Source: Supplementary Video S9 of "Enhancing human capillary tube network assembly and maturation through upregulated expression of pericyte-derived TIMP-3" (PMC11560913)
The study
The authors co-culture human umbilical vein endothelial cells (ECs) with human brain vascular pericytes in 3D type I collagen gels, in serum-free medium with defined growth factors. The pericytes carry a doxycycline-inducible transgene for TIMP-3, a metalloproteinase inhibitor, and the authors test what inducing it does to the cultures.

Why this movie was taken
It is the no-doxycycline control, in which the transgene is not induced. Brightfield (grey) shows the culture, including unlabelled EC tubes; green is GFP in pericytes. Single overlay panel, 10x objective, one image every 15 min, stated as 72–120 h of culture. The printed clock starts at 00:00 and reads 21:15 in the last usable frame; from the frame count it has probably passed 24 h once (about 45 h elapsed). Scale bar 100 µm.

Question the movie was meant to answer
How do pericytes and EC tubes behave over this period without doxycycline?

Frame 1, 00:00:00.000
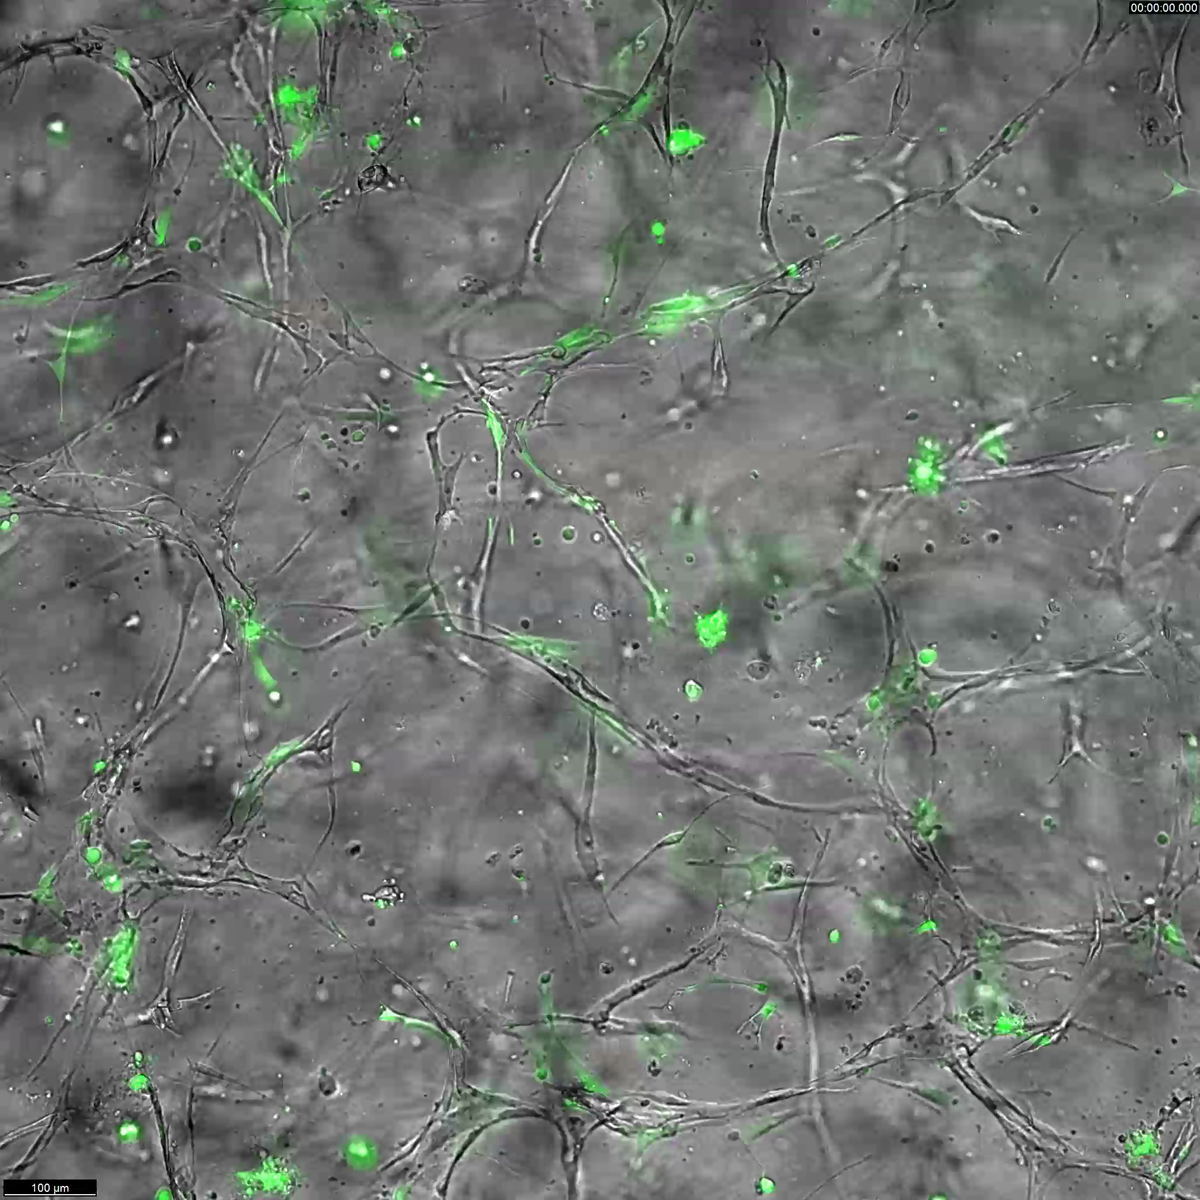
Two human cell types are building capillaries in a collagen I gel. In related work, endothelial cells (ECs) use integrins and the membrane metalloproteinase MT1-MMP to clear tunnels through the matrix as they form lumens. EC-derived factors such as PDGF-BB then draw pericytes into these tunnels. There the pericytes spread on the outer tube wall, help the ECs lay down basement membrane and limit tube widening. Pericyte TIMP-3 can restrain the proteases that both build tubes and, later, may destroy them. Here the TIMP-3 transgene is not induced, so the movie shows how the co-culture behaves without that extra inhibitor; any TIMP-3 the pericytes make naturally should remain.

At the start, about 72 h into culture, the ECs have already assembled a branched network. Many segments show paired, refractile walls that suggest a lumen, while thin pointed ends are probably sprouts or narrow, unopened segments. Pericyte recruitment is well under way but incomplete: several GFP-positive pericytes lie stretched along tubes and at branch points, as on the long central tubes, while others sit rounded or ragged in the gel, perhaps not yet recruited or dying. Blurred cells belong to other depths of the network. One frame cannot show whether pericytes are moving or tubes are stable.

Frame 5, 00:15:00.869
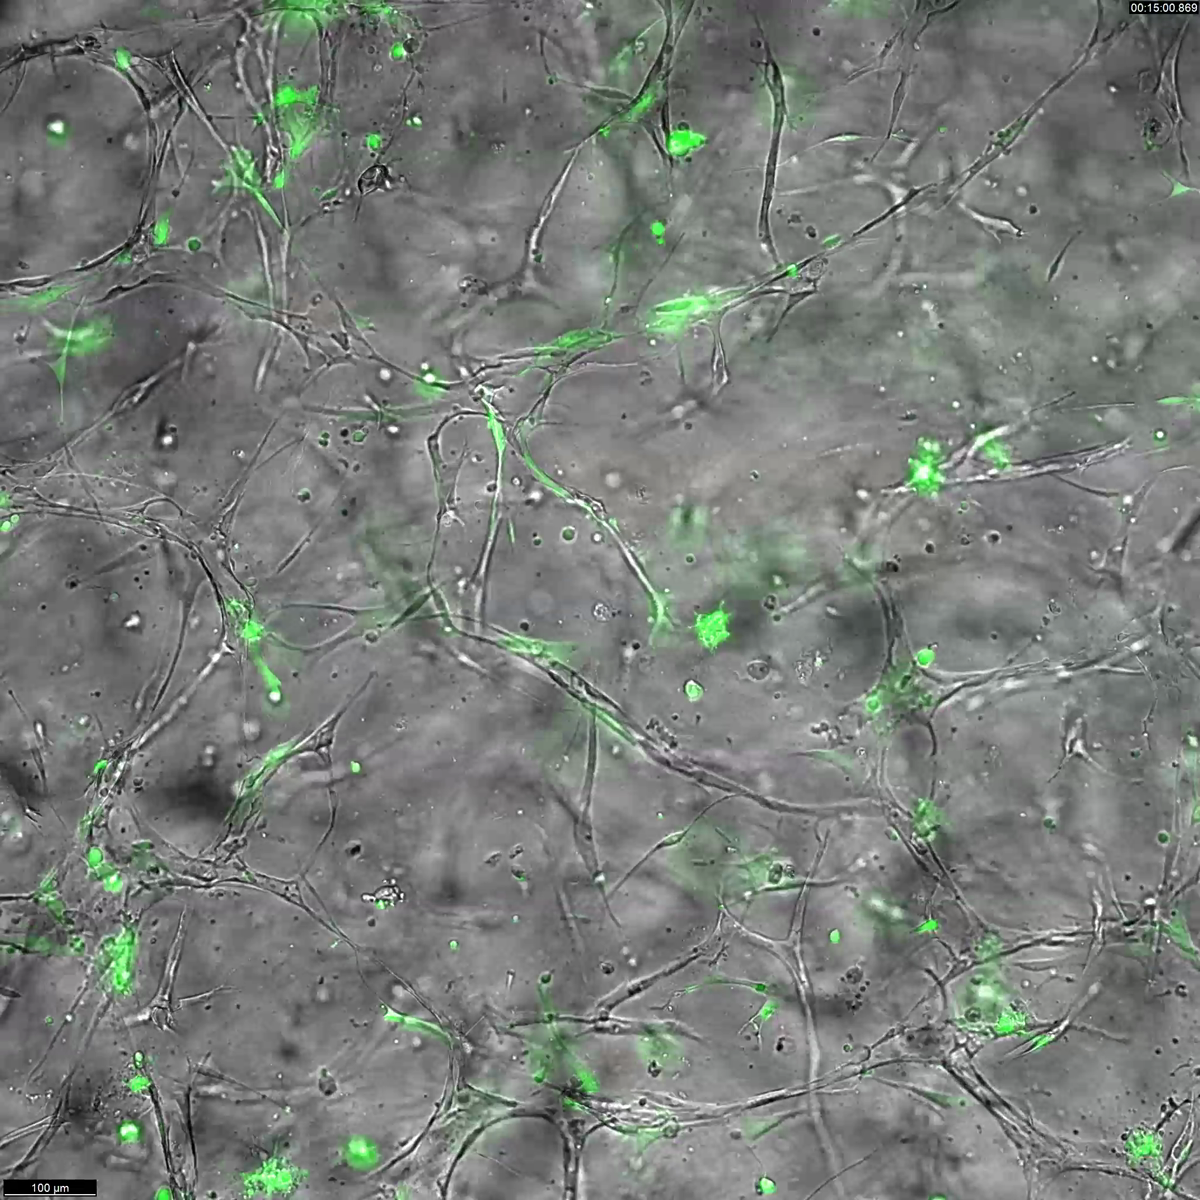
The pericytes are already active on tubes that otherwise hold their layout. Within a single 15-minute imaging step, the pericyte on the upper central tube loses its curled, compact outline and lies flatter and longer along the wall. On the neighbouring descending tube, GFP now forms a more continuous strip. This fits cells remodelling their actin-based edges and adhesions as they spread on the tube surface, although a slight focus change could exaggerate the effect. Neither cell has clearly travelled to a new position.

The isolated pericyte beyond that tube's end stays in place, but its outline becomes spikier. It may be probing the collagen with short protrusions, or blebbing under stress; one step cannot separate these.

The EC branches and junctions are essentially unchanged, with no clear new connection or collapse. That is expected, since moving a tube wall through collagen usually takes hours, whereas cell edges can reshape in minutes.

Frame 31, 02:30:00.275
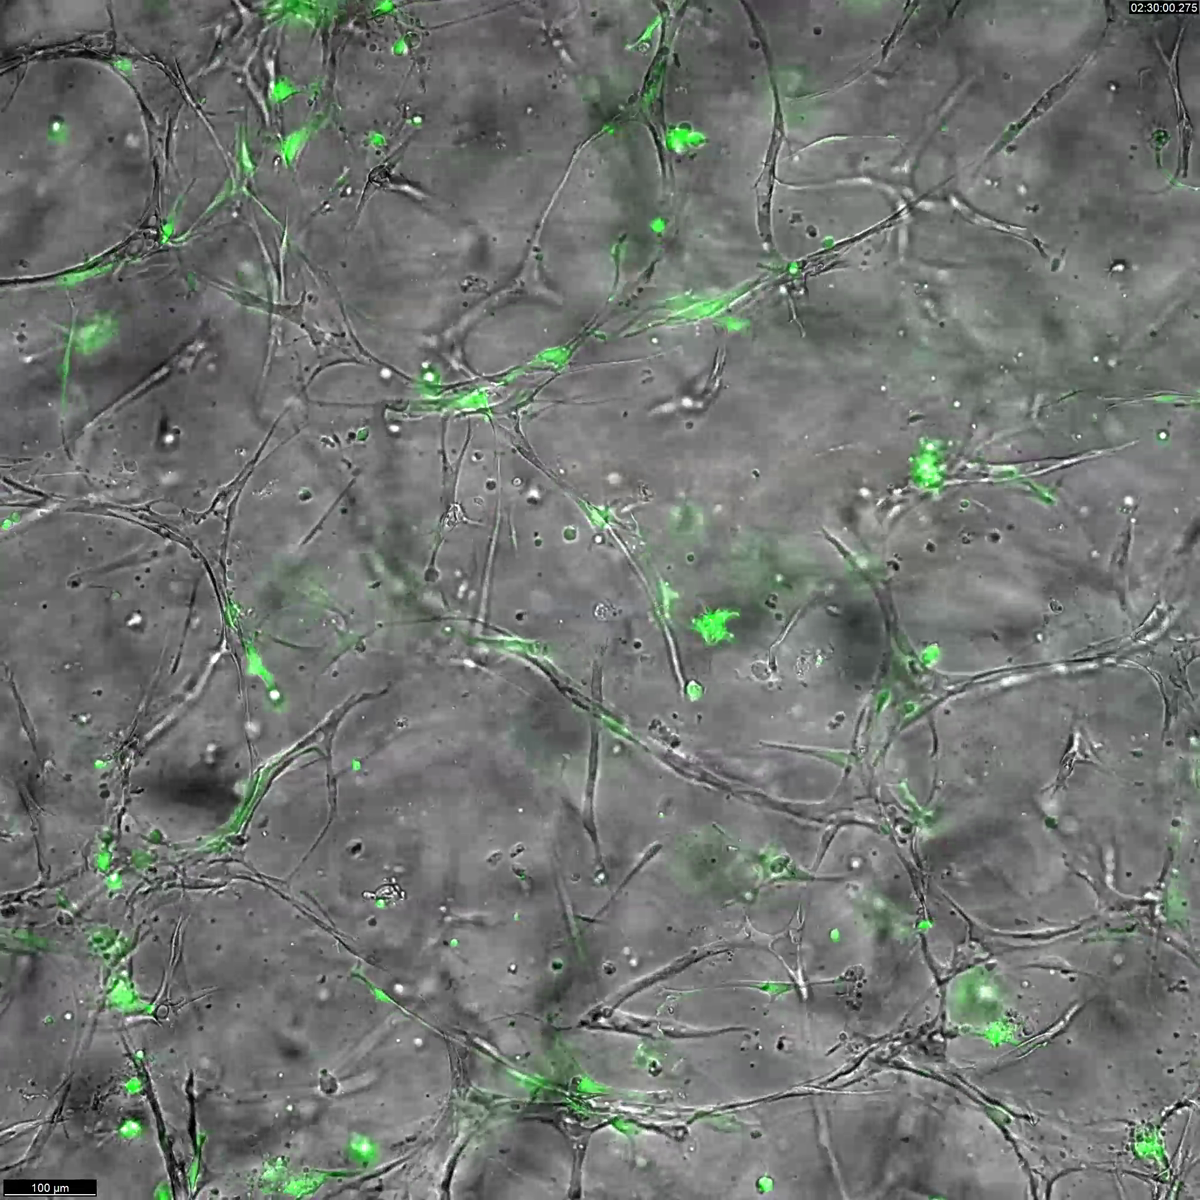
The pericytes are now migrating along the EC tubes, while the ECs extend some branches and withdraw others. At the central junction, the pericyte on the short descending tube stays elongated for about the first hour, then moves up into the junction and spreads along the crossing tube. On the neighbouring branch, GFP slides away from the junction and gathers into a compact body, leaving bare tube behind. This probably reflects actomyosin contraction and adhesion turnover on the tube wall.

That branch's EC tip also pushes tens of micrometres into the collagen, past its associated pericyte, so the pericyte is not leading the extension. Elsewhere, the short side branch beneath the upper tube loses its connection, and a thin branch below the long central tube pulls back to a free end. ECs may be retracting weakly anchored segments, although focus could hide thin links.

The isolated spiky pericyte keeps reshaping without travelling, so it is probably alive but remains unrecruited.

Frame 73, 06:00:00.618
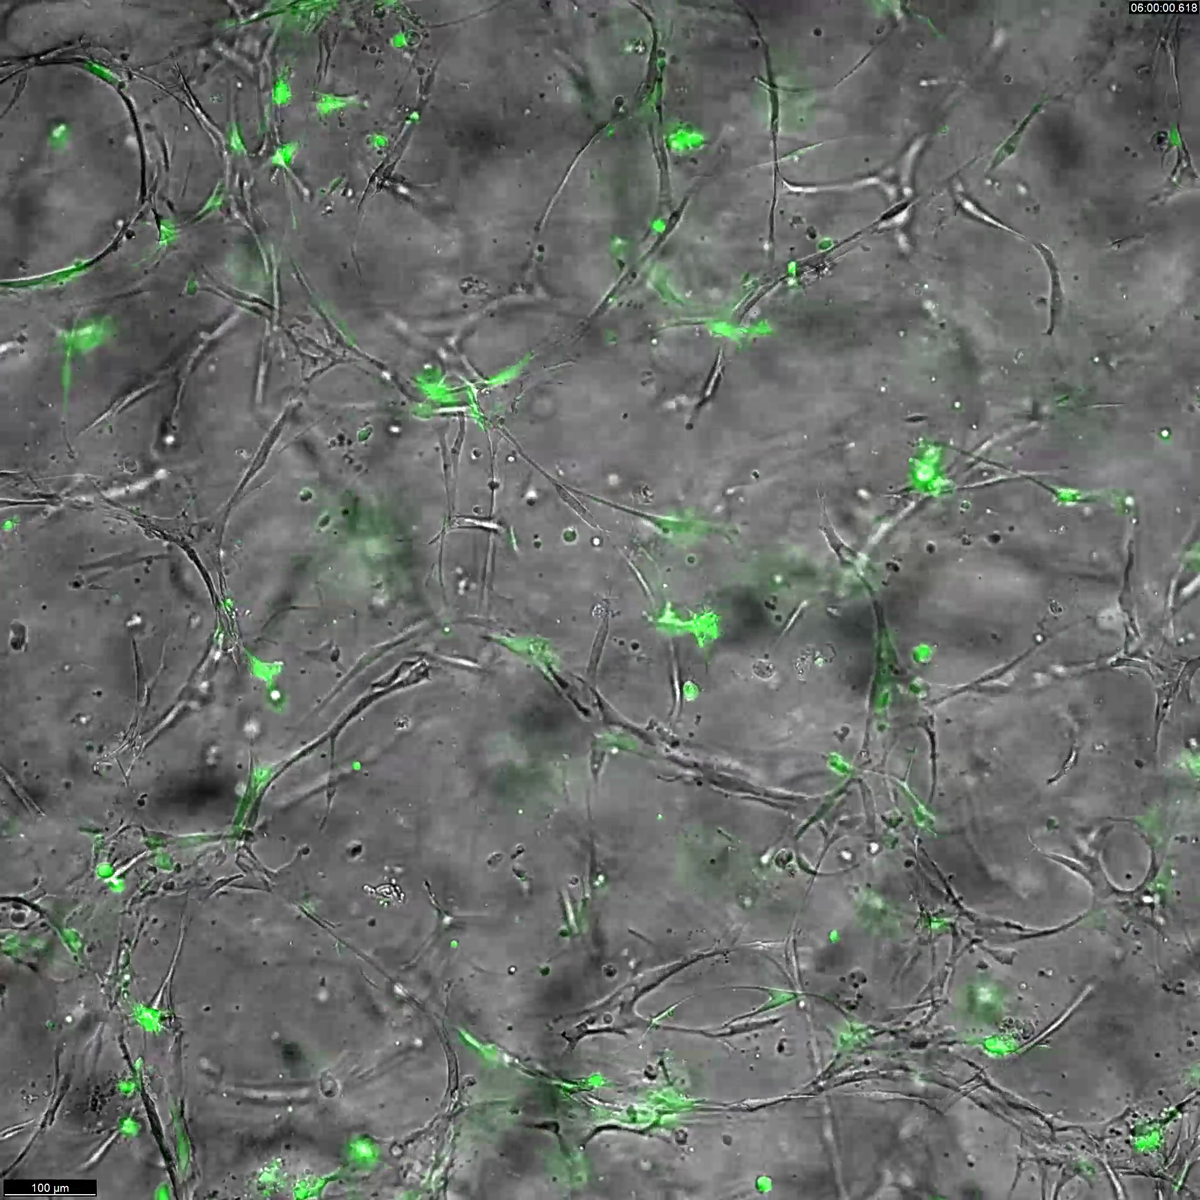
The ECs are rewiring the network faster than they stabilise it. The sprout from the left-hand hub grows until its tip meets, or passes very close to, the head of the long central tube, a likely new anastomosis; shared lumen cannot be judged here. A free sprout at the upper right also advances roughly 75 µm. Growth into intact collagen probably uses MT1-MMP, although in related work ECs can move within tunnels already cut without it [PMC9441561].

Other links are lost or redirected. The upper tube separates from the central junction and now continues into a short neighbouring branch, while its pericyte shortens from a long strip into a compact cell at the turn. The descending branch splits: its upper half swings sideways with a pericyte near its tip, leaving the lower half as a separate piece. The double-walled tube to the right of the central tube divides into two strands; one stays attached to the junction, while the other breaks and draws back. Pericyte coverage therefore did not hold the upper link; their contractility could even have pulled on it.

The spiky pericyte still has not travelled, but a neighbouring pericyte on the lower piece now reaches it.

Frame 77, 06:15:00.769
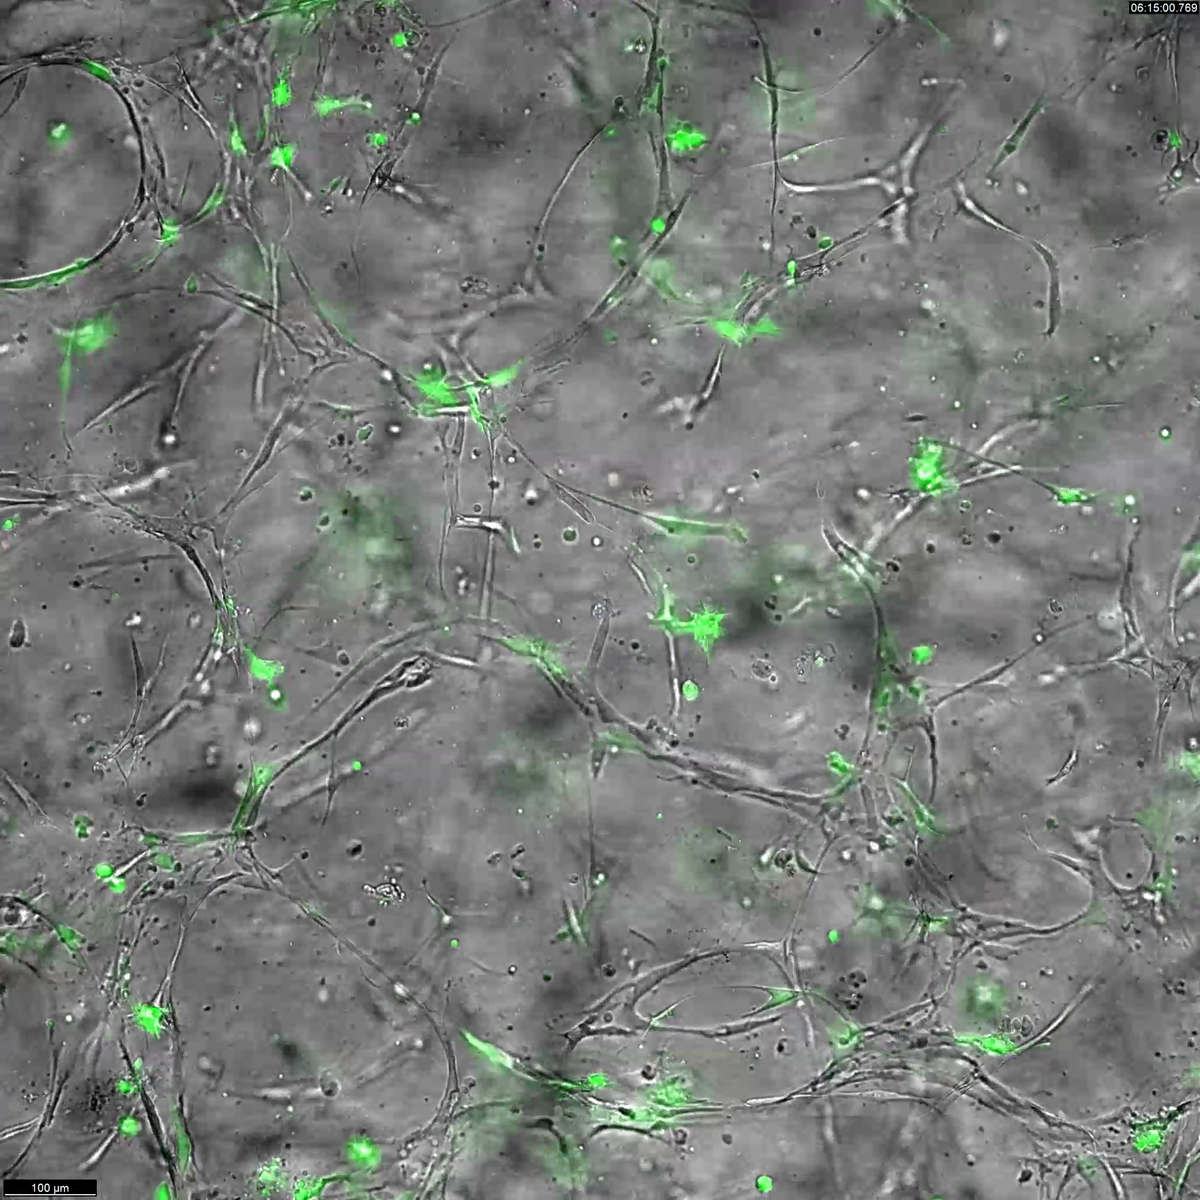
Over this single 15-minute step, the pericytes again reshape their edges while the EC network keeps its main connections. The spiky pericyte stays in place but puts out longer, thinner projections, and the bridge of GFP joining it to its recruited neighbour narrows. That favours active probing over a settled attachment, although blebbing is still possible. The compact pericyte at the turn of the upper tube also becomes more lobed and pointed, without leaving the tube, and the pericyte on the sideways branch reaches closer to that branch's tip. Edge changes this fast fit actin remodelling rather than whole-cell migration.

The left-hand sprout stays close to the head of the long central tube, but their walls do not clearly merge, so anastomosis remains unproven. The strands left by the right-hand tube keep their break, so that separation outlasts the step. Several tubes change in sharpness together, suggesting a slight focus shift that could mimic finer changes.

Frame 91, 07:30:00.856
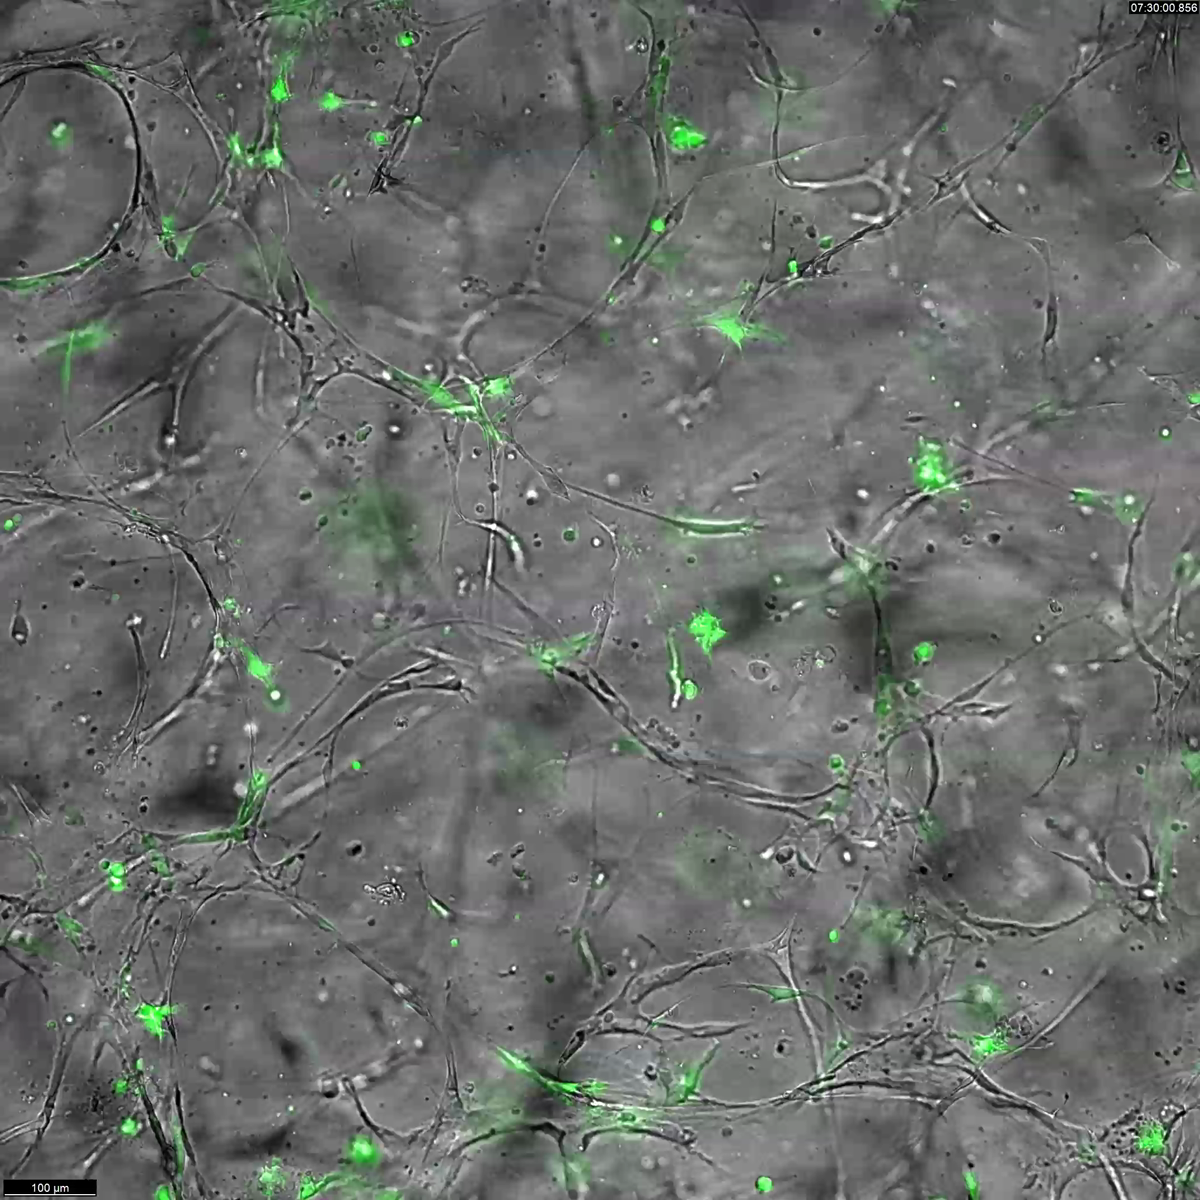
The pericytes keep crawling over the EC tubes. The spiky pericyte's neighbour stays linked to it at first, then thins its bridge, lets go and stretches down the descending branch until most of its GFP lies about 50 µm lower. The spiky cell still reshapes in place, so the contact was transient and did not draw it onto a tube. A pericyte on the lower tube moves in a jump rather than a glide: it holds its place for about half an hour, then shifts roughly 25 µm and raises a blunt process off the wall into the gel. This fits protrusion, adhesion and actomyosin contraction working in turns.

The ECs keep probing: the left-hand sprout ends in a splayed tip, apart from the long central tube's head, which further weakens the anastomosis inferred earlier. The strand beneath the central tube fades progressively, and the pericyte at its base no longer lies against the tube. ECs may have withdrawn that link, although a focus shift in the last step also makes other branches appear or vanish.

